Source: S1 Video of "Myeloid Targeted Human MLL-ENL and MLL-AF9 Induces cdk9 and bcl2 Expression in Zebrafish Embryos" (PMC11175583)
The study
The authors inject one-cell zebrafish embryos with constructs that use the lyz promoter to express human leukemia fusion genes, MLL-ENL or MLL-AF9, in the myeloid lineage. They then examine myeloid cells, blood development and responses to drugs.

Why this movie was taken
It is the wild-type control for a check of cardiovascular function, to be compared with a matching movie of a lyz:MLL-ENL injected embryo. It shows a live wild-type embryo at 48 hours post fertilization, briefly anaesthetised and immobilised, in a single greyscale panel. The methods list differential interference contrast or epifluorescence on a Nikon AZ100 stereo microscope; this appears to be the transmitted-light mode. There is no fluorescent marker, so any blood cells must be seen by their own contrast and motion. There are 100 frames; the frame interval and scale are not stated, and no clock or scale bar is printed. The caption does not name the structures in view.

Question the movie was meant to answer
Is there visible movement of red blood cells in a wild-type embryo at this stage, and if so, where and in what pattern?

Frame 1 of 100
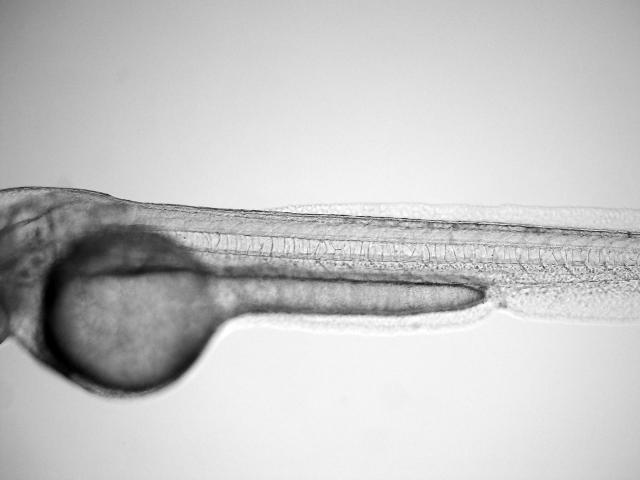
This wild-type embryo at 48 hours should already have a closed, beating circulation, and the movie asks whether its red cells can be seen moving. In zebrafish, flow starts at about 24–26 hours. The heart, between the head and the front of the yolk, pumps primitive erythrocytes into the dorsal aorta under the notochord. They run to the tail, turn back through the caudal vein and posterior cardinal vein, and re-enter the heart through the common cardinal veins, which spread over the yolk surface. These erythrocytes arise mainly from the intermediate cell mass, and their haemoglobin and refractile edges give them contrast without a label. With no MLL-ENL, this embryo sets the baseline for normal flow.

The body plan is well formed: large vacuolated cells fill the notochord, with the spinal cord above, and the yolk ball tapers into its extension, ending near the vent. Grainy tissue lies below the notochord and continues behind the vent, where the axial vessels and caudal blood-forming tissue belong; some grains are probably blood cells. A thin, textured layer around the lower front of the yolk fits the common cardinal vein. The heart itself is not clearly resolved, and one still frame cannot show flow, so circulation remains to be tested by motion.

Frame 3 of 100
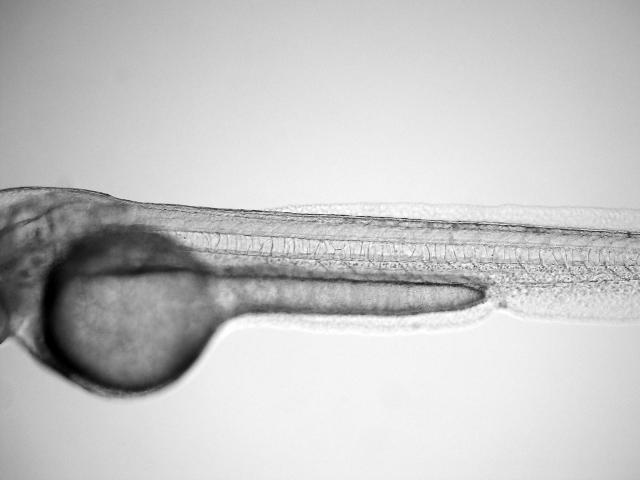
The circulation is running: red cells are already moving in the vessels under the notochord, and this is the strongest motion in the embryo. Directly below the notochord, in the dorsal aorta, the dark grains shift tailward together by about a fifth of the notochord's depth per frame, while the notochord cell borders above them stay fixed. Only flowing erythrocytes explain that. In the deeper strip above the yolk extension, where the posterior cardinal vein runs, grains shift toward the head, by nearly half a notochord depth per frame. Behind the vent, cells in the caudal vein network also move headward. Out along the artery and back along the vein is the closed loop expected at 48 hours.

The heart is probably what drives it. Between the head and the front of the yolk, a pale wedge of pericardial space opens and sharpens by this frame, as if a chamber had shrunk away from it. The aortic cells are slow just now, so this is probably the end of the heart's filling phase or the very start of ejection, though no chamber is resolved. Along one vessel between the muscle blocks behind the vent, a short column of red cells is almost stationary, so flow is not yet even in every side branch.

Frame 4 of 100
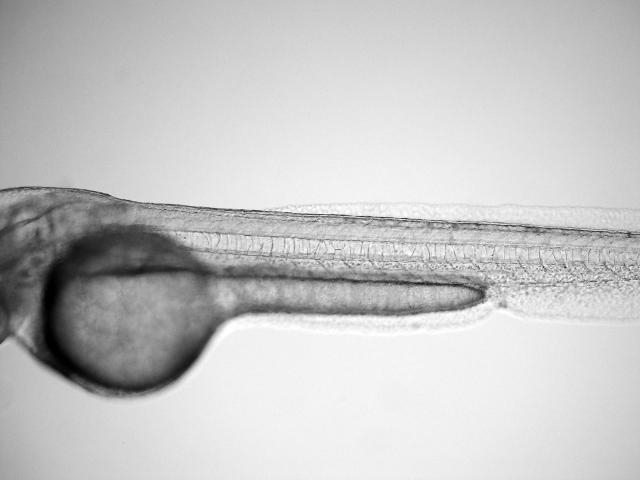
The heart is probably in the same phase as in the last frame, at or near the start of ejection. The pale pericardial wedge stays open, and only the tissue higher up against the yolk pales a little, so the beat has not yet reversed. The trunk gives the better clue: cells in the dorsal aorta creep tailward at their slowest, about a sixth of a notochord depth per frame, keeping their arrangement well enough to be matched. In other embryos, arterial flow in the trunk falls nearly to zero between beats (PMC6294260), so these cells are probably still waiting for the next pulse.

The veins do not share this pause. In the posterior cardinal vein and the caudal vein network, cells keep moving toward the head, faster than the aortic cells at this moment. The compliant vessels between artery and vein probably smooth the pulse, so return flow continues while the artery almost rests. Movement in the thin layer over the lower front of the yolk is too small in one step to give a direction.

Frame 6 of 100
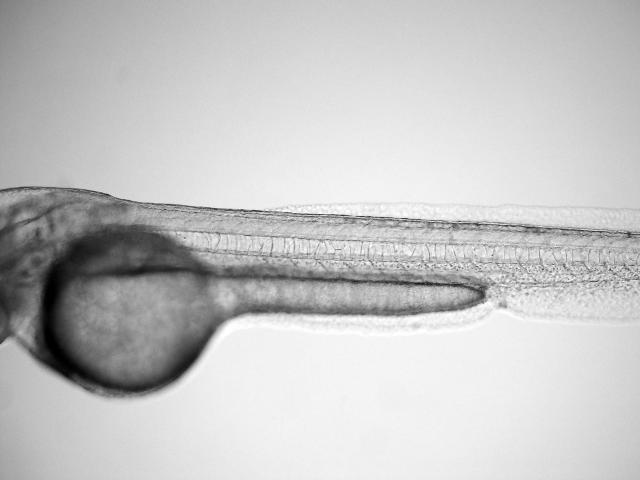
The pulse reaches the trunk. Cells in the dorsal aorta, which were creeping tailward, now move so far between frames that their arrangement can no longer be matched from one frame to the next. The same change returns on later beats at the same phase, so it is an arterial surge rather than poor focus; the notochord borders beside the vessel remain sharp and still. Loss of matching sets only a lower limit on peak speed, and that limit is well above the slow phase.

In front of the yolk, the pale pericardial wedge that was open through the last two notes begins to fade, while the tissue against the yolk above it pales. The two areas change out of step, which fits two chambers filling and emptying in turn. Since the wedge opened just before the aortic surge, it probably marks the ventricle contracting, but this rests on timing because neither chamber is resolved.

Venous cells under the aorta and behind the vent still run toward the head, a little faster than before, so the pulse is felt only weakly on the return side.

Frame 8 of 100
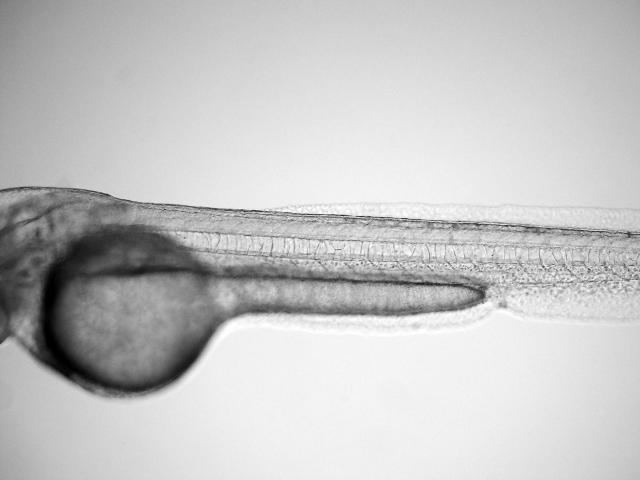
The heart completes its first full cycle of the movie. The pale pericardial wedge has closed to grey and the tissue against the yolk above it has begun to darken, bringing the region back to about the state it had at the start. A cycle of about six and a half frames fits this return, so the beat is sampled several times and the sequence of opening, surge and closing can be followed.

The dorsal aorta is still carrying fast flow as this interval begins, with grains under the notochord replaced between frames while the notochord cell borders stay put. The veins keep moving toward the head. In an intersegmental vessel just in front of the vent, single dark cells can be followed one by one down past the notochord toward the axial vessels, so this vessel is acting as a vein. Cells are easier to follow here because they pass in single file and move slowly. Farther back, the stationary column in another intersegmental vessel has crept only slightly.

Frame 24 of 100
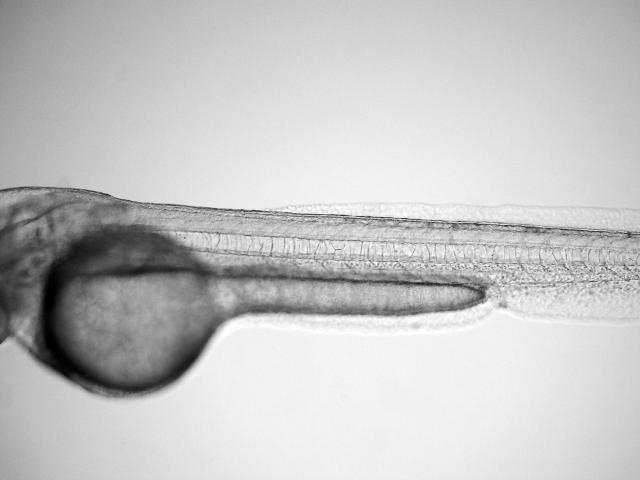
The circulation holds a steady rhythm over this interval, about two and a half beats. In each beat the pericardial wedge opens and closes and the aortic cells pass from a slow tailward creep to a surge too fast to match. Venous cells return toward the head throughout. The trunk stays still, which fits the anaesthetic: tricaine blocks the sodium channels that nerve and skeletal muscle need to fire, but at ordinary doses in zebrafish it largely spares the heart's own pacemaker.

Side branches between the muscle blocks now show both directions. Behind the vent, red cells climb one intersegmental vessel away from the aorta, acting as an artery, while neighbouring vessels carry cells downward to the vein. Such intermixed arterial and venous vessels are the known outcome of remodelling in the zebrafish trunk (PMC6294260).

The pericardial space does not enlarge and no blood pools over the yolk or along the trunk, so nothing suggests failing output or blocked return. One local exception persists: the short column of red cells in another intersegmental vessel still barely moves.

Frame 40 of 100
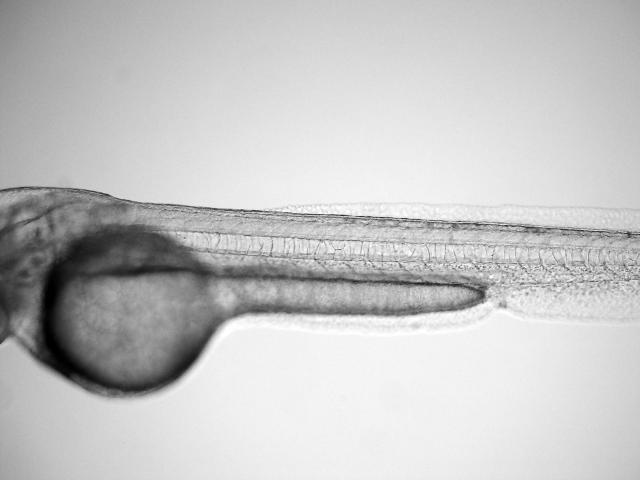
A side branch that had stalled now clears. Behind the vent, the column of red cells that had barely moved since the start creeps down its intersegmental vessel, speeds up in the last few frames, and has almost left it by this frame, draining toward the axial vein. Probably the pressure difference across this vessel had been too small to drive cells, or the column had filled a narrow lumen; the movie does not show which. In the arterial vessel nearby, a new cell has just left the aorta and is climbing steadily toward the back.

The main loop does not change: about two and a half more beats pass at the same interval, aortic cells pulse tailward, and venous cells return headward at the same pace. The pericardial space is no larger than before.

This direct view of the red cells matters because healthy form alone could not settle the question. Zebrafish can survive several days without active circulation (PMC7554775), and mutants whose hearts never beat still develop, with pericardial swelling already by 48 hours (PMC10801847). Here the cells themselves show that the heart is moving blood.

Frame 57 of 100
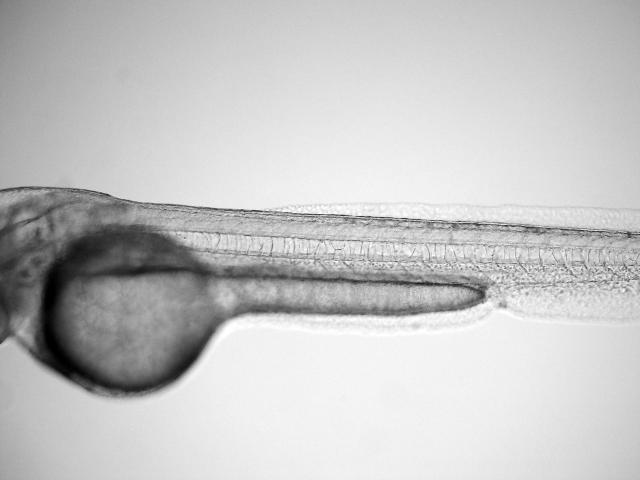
The circulation keeps the same working state for another two and a half beats or so. Beats stay evenly spaced, about six and a half frames apart, and the tissue in front of the yolk returns to the same pale and grey limits each time, so the heart shows neither fatigue nor irregular rhythm. In this frame the wedge is starting to fade while the tissue against the yolk is near its palest, the phase at which aortic cells surge.

Artery and vein can now be compared over many beats. In the aorta, red cells slow to about a sixth of a notochord depth per frame and then surge beyond matching once per beat. In the posterior cardinal vein they move headward at about half a notochord depth per frame, with much less variation. This fits other embryos, where the aorta pulses strongly and the cardinal vein much less (PMC6294260).

The arterial intersegmental vessel behind the vent delivers its cell to the back, and the vessel that had been blocked by a column stays clear of red cells. No blood pools over the yolk and the pericardial space has not swollen.

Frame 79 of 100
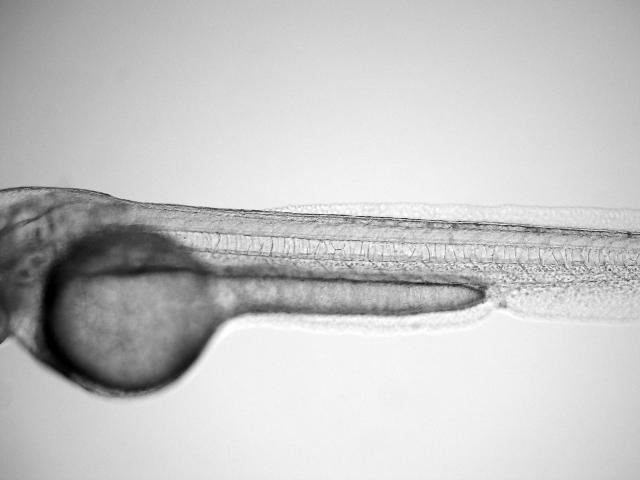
The heart keeps beating steadily, about three more times over this interval, and the circulation shows no lasting change of state. In the last beat before this frame, the tissue in front of the yolk goes from grey to pale, stays pale for about four frames, and turns grey again, while the yolk and trunk stay still. The aortic cells creep tailward as the wedge opens, surge while it is pale and fading, and slow again by this frame.

The whole pericardial outline barely changes as its contents shift. This fits atrium and ventricle filling in turn, so that blood leaving one chamber largely enters the other, but neither chamber is resolved. The space has not swollen, nor has blood pooled over the yolk.

The intersegmental vessel that cleared earlier carries red cells again: new ones enter from the back and move down past the notochord toward the vein. The vessel is therefore open, and its earlier stall was temporary. Under the front of the yolk, patches in the thin layer of the common cardinal vein creep slowly along the yolk surface, backward in the rear part and probably toward the heart in the front part.

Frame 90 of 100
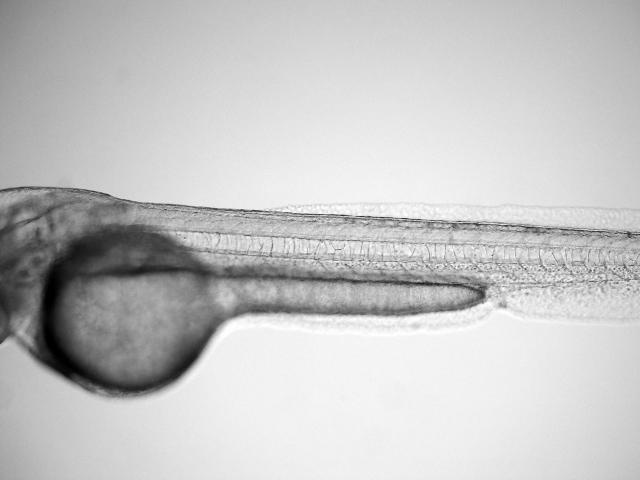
The heart continues at an unchanged working level, with nearly two beats since the last note. The tissue in front of the yolk, grey then, shows a paler wedge against the yolk in this frame, while the pericardial outline has not swollen and no blood has pooled. This is the phase in which aortic cells are surging, and here too their pattern under the notochord cannot be matched between neighbouring frames.

The regular beat allows a rough guess at time. If the heart runs at about two to three beats per second, a cycle of six and a half frames puts frames roughly 50 to 75 milliseconds apart; anaesthetic and temperature could shift this. During the surge an aortic red cell would cross several cell lengths in that time, whereas in the slow phase it moves little enough to follow.

The narrow side branches remain the clearest place to follow single cells. In the vessel that had stalled early on, several red cells are now moving down in file toward the vein, at a small fraction of the aortic surge speed.

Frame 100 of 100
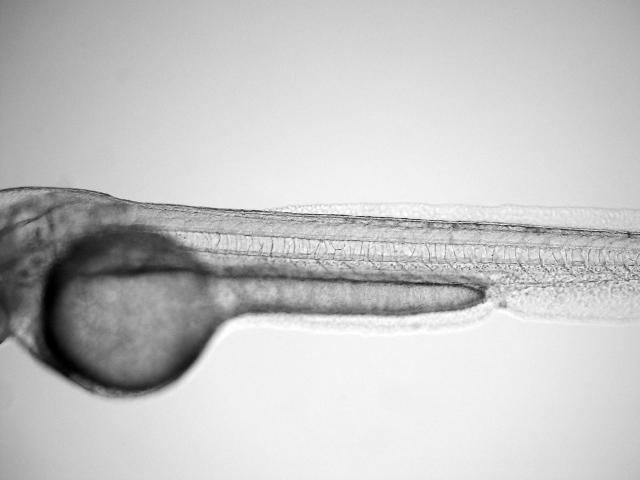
The heart beats to the end of the recording, about fifteen cycles in all, with no change in rhythm. The pale pericardial wedge is grey again in this frame, as if a chamber had refilled, which by the earlier sequence fits the phase just before the aorta slows.

Under the notochord and behind the vent, the grains form a different pattern beside unmoved notochord cell borders, and the sequence of frames shows why: erythrocytes are still passing tailward in the aorta and headward in the cardinal vein and caudal vein network. Their direction and pace match those at the start. The last of the cells in the vessel that had stalled early on are draining down toward the vein.

For this wild-type control, I therefore read a complete working loop: a regular heartbeat, pulsing flow out along the aorta, steadier return in the veins, and slower single-file traffic in the vessels between the muscle blocks, some carrying cells up and others down. There is no pericardial swelling or pooled blood. Speed is known only per frame, because the frame interval and scale are not given.

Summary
This anaesthetised wild-type embryo has a complete, pulsing circulation throughout the recording. Red cells run tailward in the dorsal aorta directly under the notochord and return headward through the caudal vein network behind the vent and the posterior cardinal vein above the yolk extension. The heart is not resolved, but the tissue between the head and the yolk brightens and darkens regularly, about 6.6 frames per beat and about fifteen beats in all, while the trunk and yolk hold still. Aortic flow follows that beat. In frames 1–4 cells creep tailward by about a fifth of the notochord's depth per frame; they then surge too fast to match before slowing again. Venous cells move at about a third to a half of a notochord depth per frame and vary less. The pale pericardial wedge opens just before each surge, so it probably marks the ventricle contracting. Vessels between the muscle blocks carry single cells, some upward and others downward. One holds a nearly stationary column until about frame 40, then clears and carries cells again from about frame 64. The pericardium does not swell and no blood pools. The frame interval and scale are unknown, so no real speeds or heart rate can be given.

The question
Yes, red-cell movement is visible, and it is clearest in the trunk. Frame-to-frame change in the aorta is about five times that of the notochord beside it, and the shift has a consistent direction in every part of the movie. The pattern is tailward and strongly pulsing in the aorta, headward and steadier in the veins, and slow single-file traffic in the intersegmental vessels. The layer under the front of the yolk, probably the common cardinal vein, also moves, but slowly and with mixed direction, so return to the heart is less well shown there. Peak aortic speed is beyond this sampling. The matching lyz:MLL-ENL movie shows the same arrangement, tailward in the aorta and headward in the vein. It is framed differently, so the two speeds should not be compared.

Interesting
1. Red cells stood nearly still in one intersegmental vessel for about six beats while its neighbours flowed, then left within a few frames. It may be a vessel still switching between artery and vein, where the pressures at its two ends nearly balance, or a column lodged in a narrow lumen. I favour the first, with low confidence. Fast imaging of a gata1 red-cell reporter with an endothelial reporter over several hours would tell them apart.

2. Patches in the layer under the yolk creep backward in its rear part and probably toward the heart in its front part. Blood in the common cardinal vein may turn around the rear edge of the sheet, or the curved yolk may distort a single path seen edge-on. Confidence is low. A ventral view with labelled red cells would settle it.

3. Some dark spots below the caudal vein network stay in place while blood passes just above them. They could be resident blood progenitors or myeloid cells in the caudal haematopoietic tissue, or fin-fold cells. Confidence is low. Imaging lyz and cd41 reporters would distinguish them, and would matter for the MLL-ENL comparison.

